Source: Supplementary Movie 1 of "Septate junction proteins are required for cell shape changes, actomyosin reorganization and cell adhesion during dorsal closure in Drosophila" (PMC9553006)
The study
The authors ask whether core septate junction proteins have a role in Drosophila dorsal closure, the mid-embryonic process in which the lateral epidermal sheets are brought over a dorsal gap temporarily covered by the extraembryonic amnioserosa. They compare wild-type embryos with cora, Mcr and Nrx-IV mutants.

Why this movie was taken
It is the wild-type (w1118) reference. The living embryo, seen from the dorsal side, expresses tdTomato-tagged E-cadherin (single channel, grey), which marks cell outlines at adherens junctions. Embryos were mounted at late germ band retraction or early dorsal closure. Single panel; each frame is a projection of 8-20 planes, 2.4 µm apart, from a spinning disc confocal with a 20X objective, one stack every 10 min. The file has 50 frames, about 40 distinct, so some may be repeats. No clock or scale bar is known.

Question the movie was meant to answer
How do the dorsal opening, the surrounding tissue and the E-cadherin signal behave over time in a wild-type embryo?

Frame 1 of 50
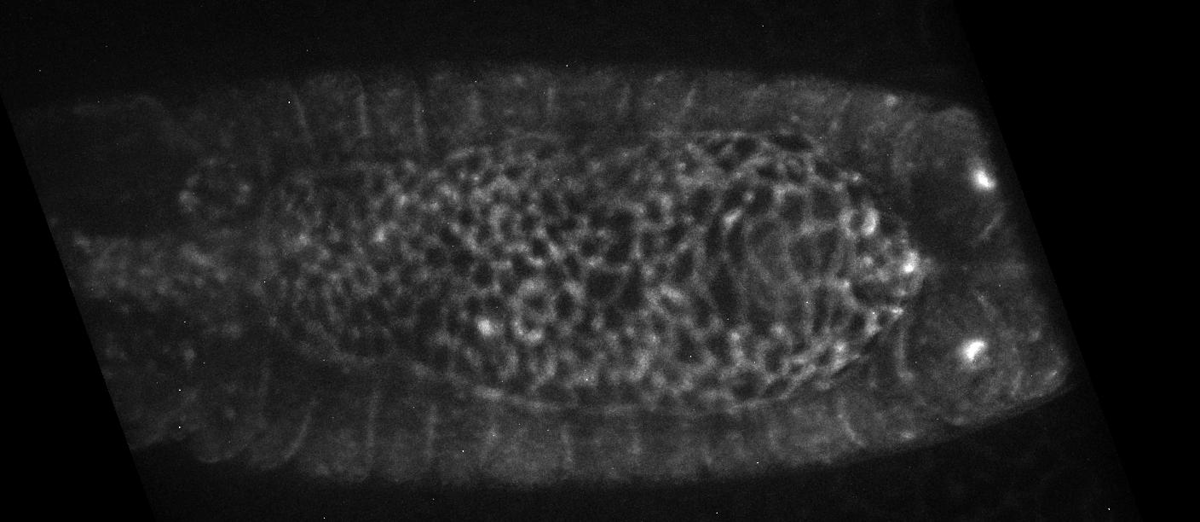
The embryo still has a wide-open back, and the amnioserosa, a single sheet of large, flat extraembryonic cells, covers the gap as a temporary lid. E-cadherin-tdTomato outlines its cells as an irregular mesh over a long oval. On both flanks lies the lateral epidermis, whose cells are too small to resolve here; the regular transverse lines across it are segmental furrows. The paired bright spots at one end are probably the developing posterior spiracles, which would put the head at the opposite end.

In dorsal closure generally, amnioserosa cells pulse, shrink apically and sometimes drop out, pulling the epidermal edges inward, while an actomyosin cable in the leading-edge cells tightens the rim. The sheets then zip together from the two corners (canthi). Adherens junctions transmit these forces between cells, so E-cadherin is both an outline and part of the machinery. This wild-type embryo sets the pace and geometry against which loss of septate junction proteins will be judged.

The germ band appears retracted and closure is at an early stage: the opening is broad, its posterior end already tapers, and no midline seam is evident. Rounded, bright-rimmed cells within the mesh could be contracting or leaving the sheet, but one frame cannot show this.

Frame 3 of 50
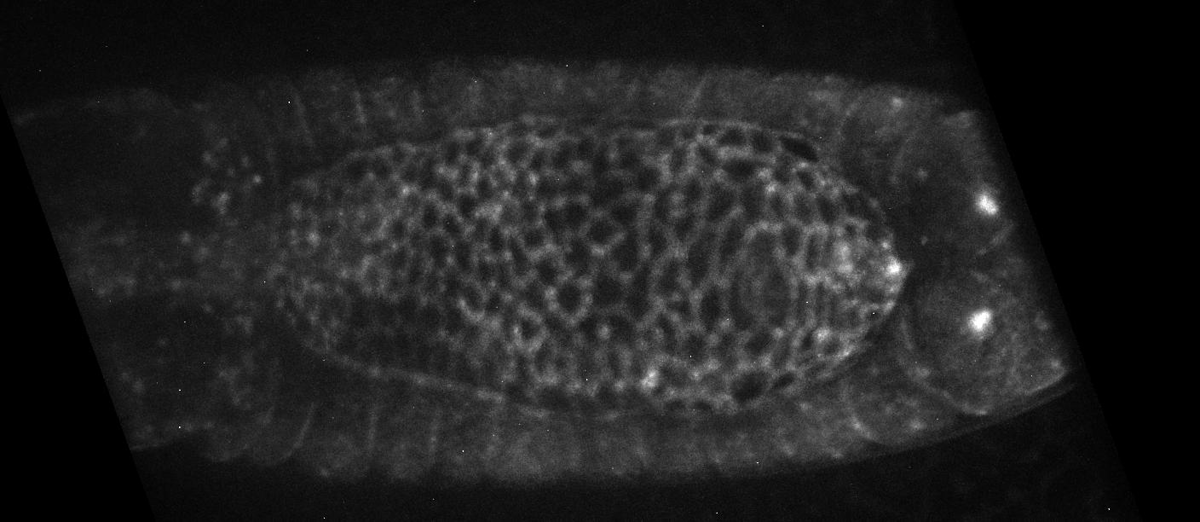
The amnioserosa is becoming rounder while the tail draws together at the dorsal midline. Over about 20 minutes the two presumed posterior spiracles move toward each other by roughly a third, in steady steps, and both shift inward, so a rolling embryo cannot explain it. The posterior canthus moves slightly headward, yet the opening widens by about 10% at mid-trunk, because both rims move outward and the visible bands of flank epidermis narrow.

This is not yet closure. In other work amnioserosa cells shorten, become isodiametric and pull as the germ band retracts (PMC12402285); an oval that shortens and widens fits the end of that process. Slight flattening of the embryo could add to the widening.

The amnioserosa has become a more even mesh with a smoother rim, and the cells near the posterior canthus look narrow and crowded. That would fit tension evening out across the sheet, but sharper focus may contribute.

The rounded, bright-rimmed cells were no longer recognisable within 10 minutes. They may have left the sheet or relaxed; amnioserosa pulses, known to last minutes, are too fast for this sampling.

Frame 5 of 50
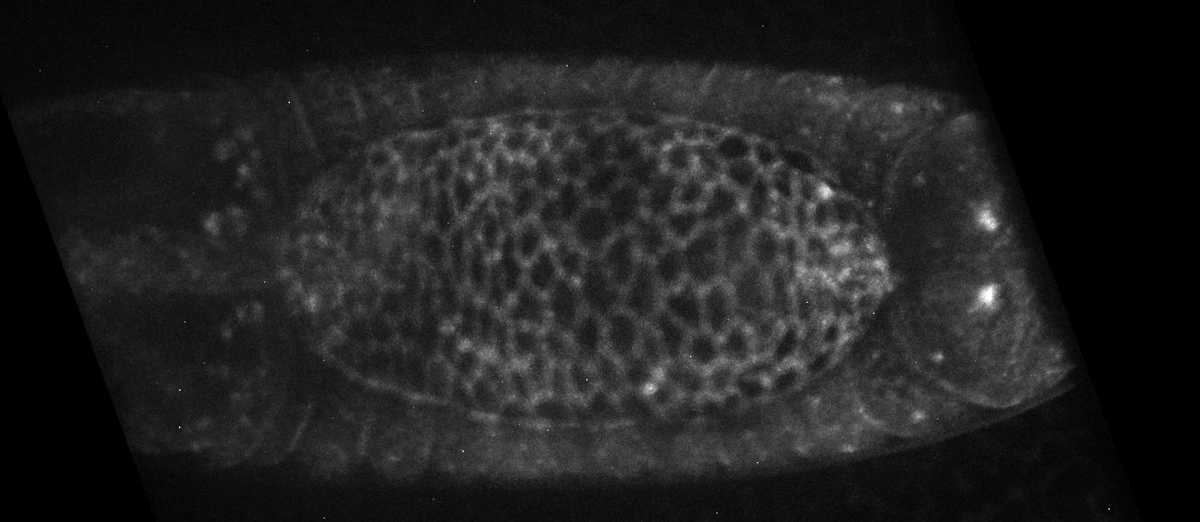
The tail is still drawing together at the midline, and the flanks are not closing yet: the opening widens again by about 5–10% at mid-trunk while it shortens by about 4%. The presumed spiracles lose about another third of their separation over 20 minutes, at a nearly steady pace, and a curved furrow now sets off the tail segment more clearly on both sides. The two halves of the tail epidermis are probably converging and rounding up as germ band retraction finishes, ahead of closure proper.

The posterior canthus shifts slightly headward, mostly in the first 10 minutes, and becomes blunter. Zipping should leave a sharp corner and a growing seam, so it has probably not begun. The smooth, rounded rim fits a leading edge under tension; since both rims still move outward, the pull of the amnioserosa does not yet win at mid-trunk.

Central amnioserosa cells remain broad and polygonal, whereas those near the posterior canthus stay crowded, many narrow along the body axis. Closely packed junctions there probably account for much of the stronger E-cadherin signal, without requiring more protein.

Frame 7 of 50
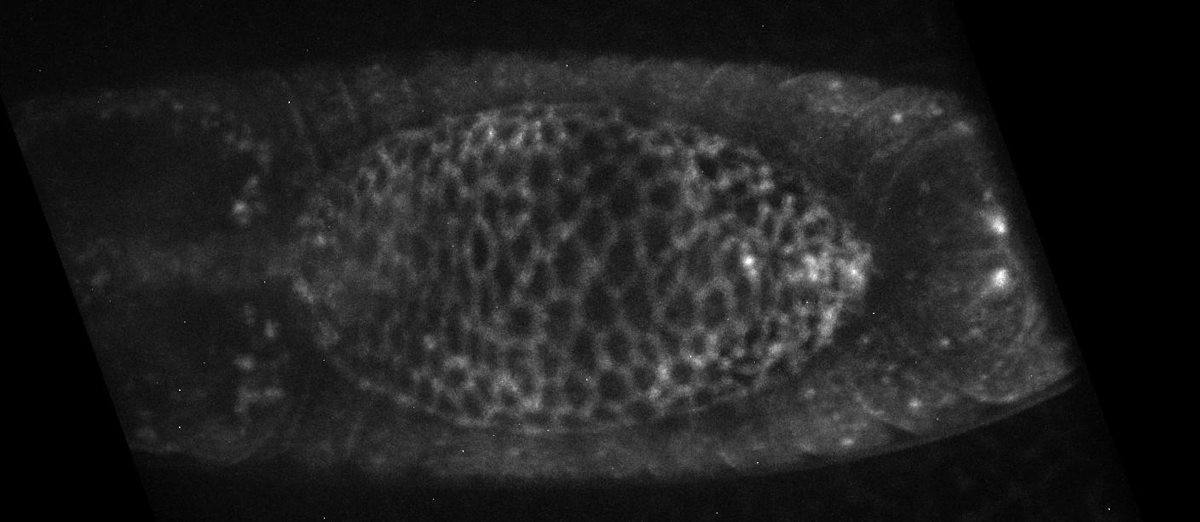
The embryo is still reshaping its tail, and the opening changes unevenly: it begins to narrow near its posterior end while mid-trunk widens by a last 5% or so. Close to the posterior canthus the opening loses about a fifth of its width in 20 minutes, partly because the canthus itself moves headward. The widest part therefore comes to lie farther headward than at the start.

The presumed spiracles lose a bit under a third of their separation and now also shift tailward, mostly in the last 10 minutes. The dorsal tail epidermis between them and the canthus therefore lengthens along the body axis while narrowing across the midline. Finishing germ band retraction could explain the tailward shift, and cell rearrangement or stretching the lengthening, though the tail's curvature may exaggerate both.

The opening shortens by roughly 5%, with the anterior margin also edging inward. No seam trails behind the blunt posterior canthus, so the shortening still does not look like zipping.

Amnioserosa cells at the posterior end are packed more tightly, and their E-cadherin signal is more concentrated, as expected if they shrink apically or are compressed lengthwise. A bright focus just headward of them could be a strongly constricting cell, but it is too new to judge.

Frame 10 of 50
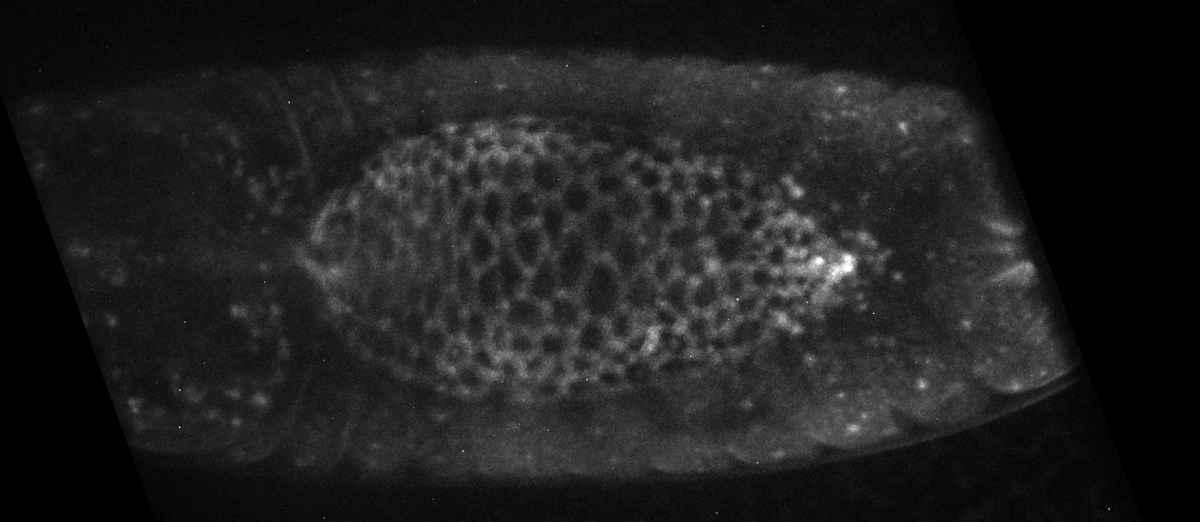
Closure proper has begun at mid-trunk: the lateral epidermis on both flanks now advances over the amnioserosa, reversing the earlier widening. The opening loses about 10–15% of its greatest width in 30 minutes, nearly all of it in the last 20, while the embryo's outline holds, so rolling cannot explain it. The posterior half narrows most, by about a quarter.

The opening is turning from an oval into an eye shape. The posterior canthus sharpens early, the anterior one only at the end. This is the geometry expected when the two leading edges meet at an angle, so zipping is probably starting, although no clear seam is visible and the opening shortens by only a few percent. Amnioserosa contraction could be drawing in the flanks, with the actomyosin cable smoothing the rim.

Posterior amnioserosa cells look smaller, and E-cadherin is concentrated at the canthus, fitting apical shrinkage. Rounded bright granules now lie just outside the posterior rim and behind the canthus. In other embryos amnioserosa cells often delaminate at the posterior canthus and then fragment (PMC12402285), so the granules may be such remnants. The bright focus persisted for a frame, then faded while apparently drifting headward; an extruded cell is possible but unproven.

The presumed spiracles, now at the tail margin, have lost about three quarters of their starting spacing. Their meeting is used elsewhere to mark closure onset (PMC12402285), which fits this stage.

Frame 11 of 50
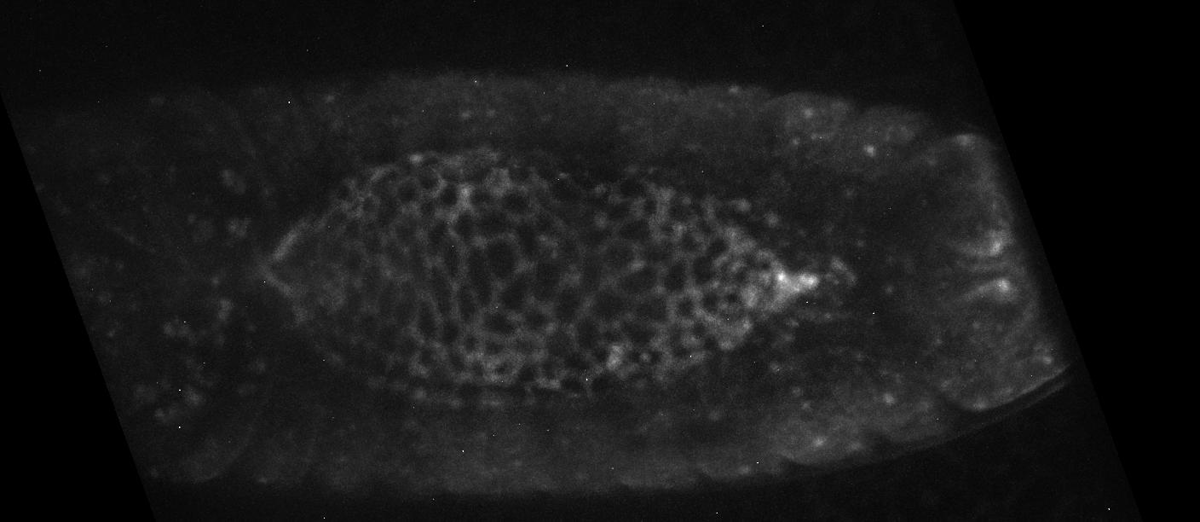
Both epidermal flanks keep advancing, and the opening loses about another 10% of its greatest width in 10 minutes, the fastest narrowing so far. Each rim moves inward relative to spots on its own flank. The whole embryo slides headward, carrying both canthi with it, so their shift is not zipping; the opening keeps its length.

The posterior corner changes most in shape. Its edges now meet in a narrow beak ending in a short stem of concentrated E-cadherin. This could be the first bit of seam, where opposing leading edges touch and build junctions, or amnioserosa cells squeezed between them; the resolution does not separate these. At the anterior canthus the two edges form a straight-sided V, as expected under tension.

Amnioserosa cells lose their even mesh, and many look smaller or more irregular. Uneven apical contraction would explain this and help pull the flanks in, though the softer focus exaggerates it. The presumed spiracles hold their spacing, suggesting their convergence has paused.

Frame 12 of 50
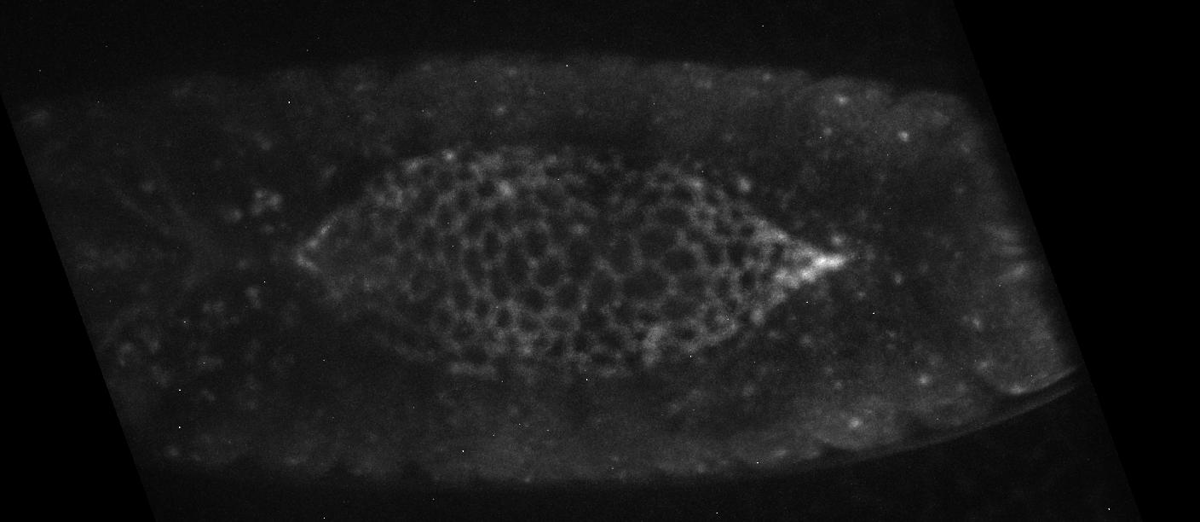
The opening keeps narrowing at mid-trunk, by about another 10% of its greatest width in 10 minutes and so at much the same pace as before, while the posterior half hardly narrows. The whole embryo slides back tailward and slightly sideways; measured against spots on the flanks, both rims still move inward and the posterior canthus gains slightly headward, while the anterior canthus barely moves. The epidermis may therefore be catching up at mid-trunk after the posterior end led, although the embryo's slide makes a single 10-minute step uncertain.

The posterior corner straightens. The kinked stem of concentrated E-cadherin becomes a smooth wedge with two straight edges meeting at a point, as expected if the leading edges are taut and pack amnioserosa cells between them. No seam lengthens behind it, so the stem was more likely squeezed amnioserosa than the first bit of seam; zipping is still slow or just starting.

The central amnioserosa again shows an even polygonal mesh. The irregularity I attributed partly to contraction was therefore mostly softer focus or a passing contraction. Cells remain larger in the centre than near the canthus, so the size gradient persists.

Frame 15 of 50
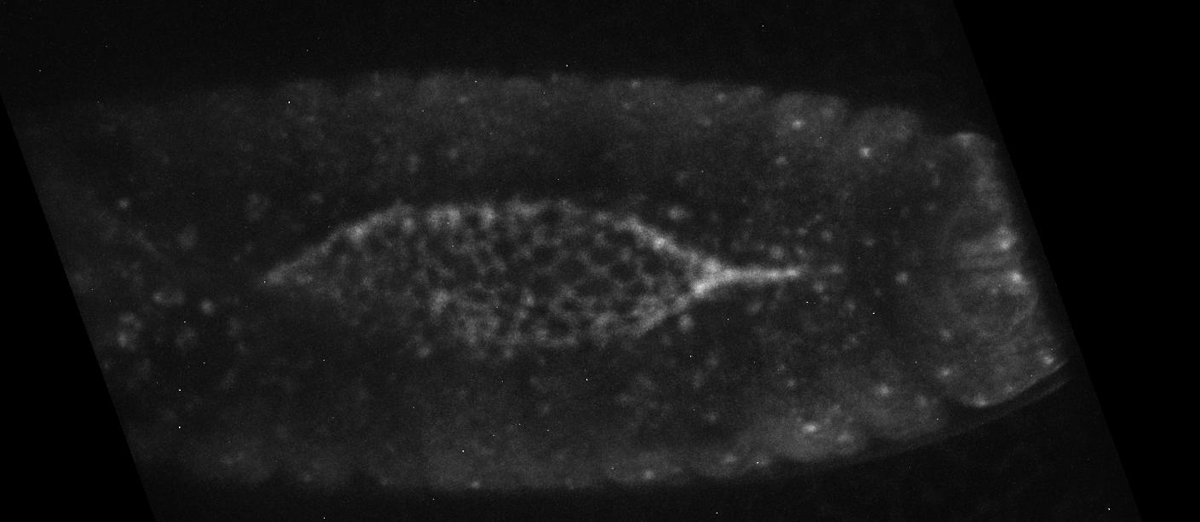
Closure has moved into its fast phase. Both epidermal flanks advance steadily, and the opening loses about a third of its greatest width in 30 minutes. Each rim advances by a similar amount relative to its own flank, so the embryo's headward slide, mostly in the last 10 minutes, does not explain the narrowing.

The posterior end now probably zips. The wedge of concentrated E-cadherin first becomes a thick stem, then thins into a straight midline line about one sixth as long as the opening was, while the fork ahead of it moves headward relative to the flanks. This fits opposing leading edges pressing together and building junctions, though amnioserosa cells trapped or tucked beneath could add signal. The stem I discounted earlier may therefore have been a first step toward this seam. The anterior canthus barely gains ground, so closure is lopsided.

Amnioserosa cells shrink overall, central ones included: those at the centre lose roughly 15% of their outlined area and the posterior ones more, so posterior cells stay the smaller ones. Widespread apical contraction probably helps pull both flanks inward.

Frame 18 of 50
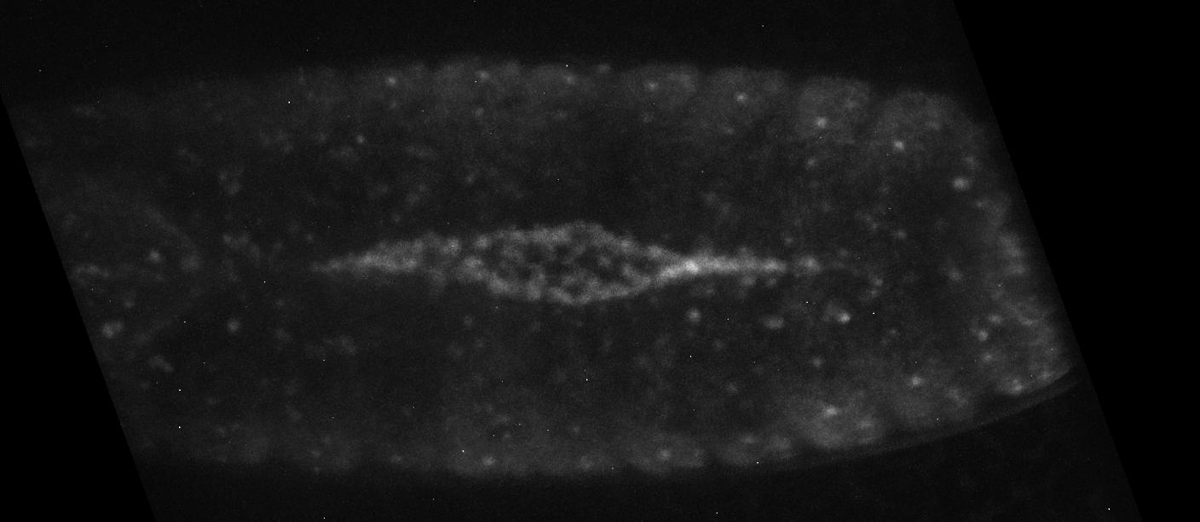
The epidermal flanks are rapidly covering the amnioserosa, and the opening halves its greatest width in 30 minutes. Both rims advance by similar amounts relative to the embryo's outline. The largest step is the first, and each later one is smaller, so absolute speed falls as the remaining amnioserosa shrinks.

Zipping now becomes clear. After the embryo slides tailward as a whole in the first 10 minutes, its flanks hold nearly still while the posterior fork moves steadily headward, leaving a longer E-cadherin-rich midline line. This strengthens the seam interpretation, although trapped amnioserosa could still add signal. The anterior canthus gains less ground, but its neighbouring region collapses into a thin, crowded strip, so the anterior end is starting to catch up.

Central amnioserosa cells remain recognisable, but fewer appear to span the opening. Apical shrinkage alone would preserve that number, so cells are probably also dropping out or being tucked beneath the advancing epidermis; no individual departure is resolved.

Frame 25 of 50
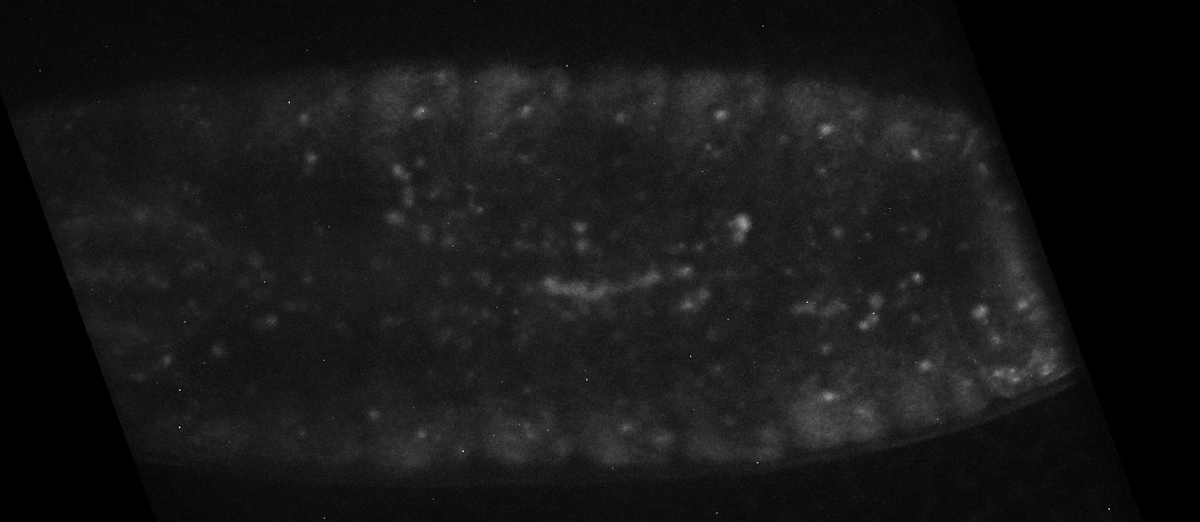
The epidermis finishes closing the back: the two flanks meet at the midline. The gap narrows in nearly steady steps; a pocket with cell outlines remains in frame 21, is a solid bright spindle in frame 22, and no opening is resolvable by frame 23. The anterior canthus region has collapsed into a line by frame 20, so the last open pocket is mid-trunk, roughly where the two converging ends meet.

The flank epidermis also stretches along the body axis as it closes. About one E-cadherin punctum per segment can be followed on each flank: the rows shift toward the midline and lengthen by nearly a fifth in 70 minutes, mainly because the foremost puncta move headward. Both flanks agree, so rolling alone is unlikely. Head involution drawing trunk epidermis forward is a possible cause, but the head is not resolved.

The E-cadherin-rich line shortens from both ends while the pocket is still closing and goes on fading afterwards, leaving a weaker strand under a third of its starting length. A permanent epidermal seam should persist, so much of this signal probably came from crowded amnioserosa tucked beneath the joined edges, contrary to my earlier reading. In other studies the internalised amnioserosa degenerates by apoptosis (PMC12402285); sinking out of focus or junction loss would also dim it here. The strand finally bows and drifts off line, as a detached remnant might.

Segmental furrows along the flanks look more distinct. The puncta near the midline could be epidermal structures or cell debris.

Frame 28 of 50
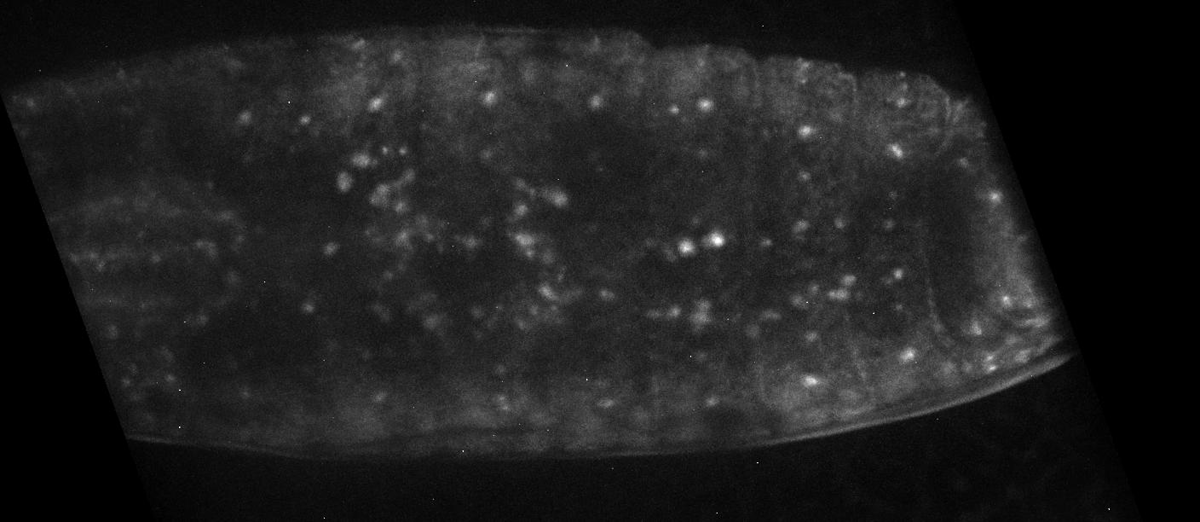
The back stays closed over these 30 minutes, and the remnant beneath it breaks up. The bowed E-cadherin strand dims within 10 minutes, shortens to a fragment, and is no longer recognisable as a continuous line by the end. This supports tucked-under amnioserosa being dismantled rather than a permanent seam, although sinking out of focus would look similar.

The puncta fall into two groups. On each flank, about one per segment keeps its order, so these are probably epidermal or sensory structures. Their rows lengthen by about another 5% as the foremost move headward farther than the rear ones, so the trunk epidermis is still stretching, most strongly toward the head. The puncta near the midline end up in chains curving across the trunk. They may be amnioserosa debris, perhaps taken up by macrophages, or junctions on the developing midgut, whose constrictions could shape the chains.

Fine transverse lines now mark segment borders across the tail. In the last 10 minutes the tissue brightens throughout and both flank margins shift the same way, one farther than the other; a change of focus or imaging depth with a slight roll explains this better than growth or more E-cadherin, and it may also have brought some of the internal chains into view.

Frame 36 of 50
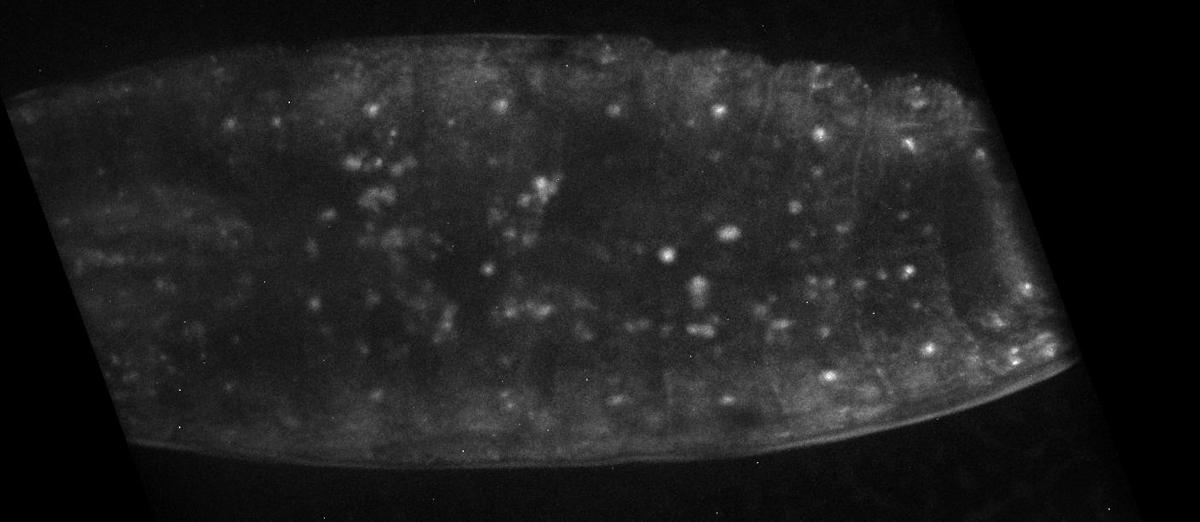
The closed back stays sealed, while tissue beneath it keeps rearranging. Each image is now shown twice, so this interval holds four new time points, about 40 minutes if the repeats add no time. No gap reopens at the midline. The flank puncta keep one per segment and their rows spread along the body axis by about 3–4% on both flanks. Most of the change lies between the foremost puncta and little between the rear ones, so the trunk epidermis is still stretching mainly toward its head end; uniform flattening toward the viewer fits less well.

Internal puncta follow different paths. Two bright bodies in the mid-to-posterior trunk roughly double their separation in steady steps, mostly because one moves headward. Nearby, puncta line up in a curved row that straightens and then breaks up, while the clusters farther headward become more compact. Such lasting rows could be junctions of the reshaping midgut or another tube, but many puncta are separate rounded bodies, so amnioserosa debris or macrophages carrying it fit as well. Their identity needs a second marker.

Segmental furrows deepen along one flank margin, consistent with continuing epidermal shaping.

